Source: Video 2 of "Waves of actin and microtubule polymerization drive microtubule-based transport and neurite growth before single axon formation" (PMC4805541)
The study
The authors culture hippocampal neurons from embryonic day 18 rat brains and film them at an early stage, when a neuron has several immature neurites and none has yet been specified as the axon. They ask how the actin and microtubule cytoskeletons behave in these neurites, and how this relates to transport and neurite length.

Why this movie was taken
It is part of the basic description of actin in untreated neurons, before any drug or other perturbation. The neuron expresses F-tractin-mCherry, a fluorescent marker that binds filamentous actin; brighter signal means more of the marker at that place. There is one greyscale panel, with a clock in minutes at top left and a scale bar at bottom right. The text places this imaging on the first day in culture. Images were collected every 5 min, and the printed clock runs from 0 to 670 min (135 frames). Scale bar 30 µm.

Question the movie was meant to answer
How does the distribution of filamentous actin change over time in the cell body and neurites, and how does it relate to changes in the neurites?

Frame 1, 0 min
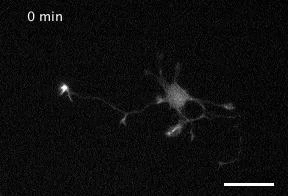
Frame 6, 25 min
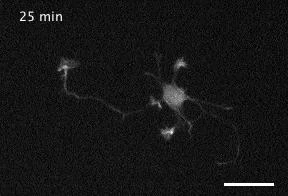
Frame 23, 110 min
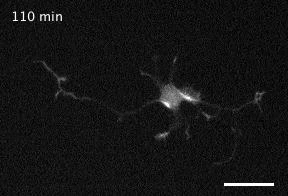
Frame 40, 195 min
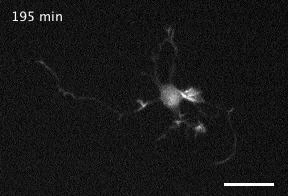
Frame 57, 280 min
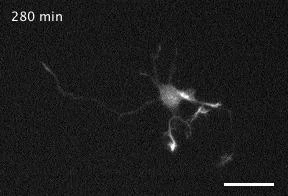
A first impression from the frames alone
The longest neurite lengthens most while its tip stays F-actin-poor and receives no traceable pulse. Seen: its growth cone is the brightest tip at 0 min, spreads by 25 min and never regains that intensity. The neurite still goes from about 65 to about 110 µm, with gains near 445 and 610-620 min. Fans entering its base (125-135, 400-415 min) fade before the tip, while neurites that receive pulses often lose what they gain. Inference: net elongation here may be carried by microtubules, transport or low-level actin assembly, and pulses may mainly drive fluctuation. A low, stable F-actin tip could itself favour net growth.

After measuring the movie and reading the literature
Longest neurite sometimes grows without visible actin pulses
In one young nerve cell, the longest process advanced in four steps, two of them with no visible actin pulse reaching its end, but it also stood still for about six hours with the same dim tip, so dimness alone does not go with growth.

First, what could not be tested: the cause. One actin channel at 5 min cannot show microtubules or transport, and this is one neurite of one cell.

The claim was that the longest neurite grows most while its tip is F-actin-poor and receives no traceable pulse. It does lengthen, from about 72 to 116 µm, and its tip dims roughly fivefold over the first 100 min and never regains that level. But dimness and growth do not run together. Growth comes in four steps: 22 µm in the first 75 min, starting with the brightest tip, then 12, 6 and 23 µm. Between the first two lie about six hours of dim tip and a loss of 7 µm.

It does not lengthen most. The one other neurite measured, upper-left, gains at least 52 µm net while six pulses run along it. Only three of these were followed by clear gains, and it lost 41 µm in between, so the reader's remark that pulse-fed neurites give back their gains has some support.

Pulses are scarce in the long neurite, but present. Two enter the shaft and are plain to 25-35 µm. The first was followed by no advance. The second left one of the strongest distal tracks of the record and was followed by the 12 µm step. That track was found after scanning many starts and speeds, so it is suggestive only. The same filter found synthetic pulses of 10 counts 97% of the time, but 7 counts only 37% and 4 counts never. By this test two of four advances had no distal pulse, only flashes at the base. That is the part of the claim that I keep.

The upper neurite's bright tip touches the long neurite at frames 89-90 and from 113 on, overlapping two of four advances. One of these began before contact, the 6 µm step had no contact, and later contact brought no growth. It remains a weak lead.

No clean repeat was seen in five other movies; in Videos 4 and 5 the longest neurites have bright tips. The paper says about 90% of day-1 outgrowth accompanies waves, with more wave-free growth later, data not shown. Mortal et al. 2017 measured 126 neurites: those with few or no waves grow most, on day 1 as on day 2. A 2026 Nature paper reports polarised axons elongating without waves. The idea is therefore already published and better tested. The proposal that a low, stable actin tip favours growth is not supported by this neurite.

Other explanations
A. Reader's reading as a whole (net growth independent of pulses, favoured by a low-actin tip): about 15%. For: 2 of 4 advances lack a detectable distal pulse. Against: +22 of +44 µm net came with the brighter tip; about 6 h of dim tip gave -7 µm.
B. Faint or fast pulses precede every advance: about 20%. For: 5 min sampling, detection limit 7-10 counts, base flashes before or during both pulse-poor advances. Against: low late distal scores (start 101 at the 28th percentile, 102 at the 82nd).
C. Contact with the pulse-carrying sister neurite is the main cause of late gains: about 8%. For: contact at frames 89-90 and from 113 overlaps 2 of 4 advances. Against: of those 2, one begins at frames 87-88, before contact; the +6 µm step has none; contact persists through frames 126-135 with -0.6 µm; 13% of frames precede a gain of at least 6 µm. No formal permutation test was run; n = 2 would not carry one.
D. Identity swap of the distal piece: about 2%. The long tip already lies beyond the crossing at frame 112 and the upper neurite keeps its own free tip at 121-125.

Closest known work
PMC5741660 (Mortal 2017; nearest; opened by passages): rat hippocampal neurons, DIV1-2, LifeAct, 126 neurites; those with no or few waves grow far more (to 400-450 µm) than wave-rich ones (under 50 µm), no DIV1/DIV2 difference. Same claim, tested with numbers. Left as new here: only that one neurite in the source's own wave movie has pulse-poor steps, and the contact lead.
PMC13538037 (Nature 2026; opened by passages): waves drive oscillatory growth; in slices polarised axons 'did not acquire waves but elongated persistently'. Same logic; differs in cortical neurons and polarised stage.
PMC4805541 (source; opened by passages): wave-coupled growth dominates.
PMC5575062 (abstract only): F-actin dynamics are higher in axonal growth cones; related to the low-stable-actin idea and points the other way on stability.
PMC5372798 (abstract only): wave interval depends on proximal neurite width; might bear on why this neurite gets few pulses.

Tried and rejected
Frame 82 registration failed (pulled by the bright fan) and was replaced by a neighbour-like shift. The automatic tip follower drops out at isolated frames (e.g. 93), so 3-frame median lengths were used. Distal segment z-scores alone were rejected because late quiet frames also reach 2.5-5; the matched filter with synthetic pulses replaced them. Signal near 75 µm after frame 113 was rejected as long-neurite signal: it is the upper neurite's tip. Upper-neurite base peaks at frames 28 and 106 were not counted as its pulses because the base is shared with upward neurites that brighten next. Contact was rejected as main explanation on timing and small n.

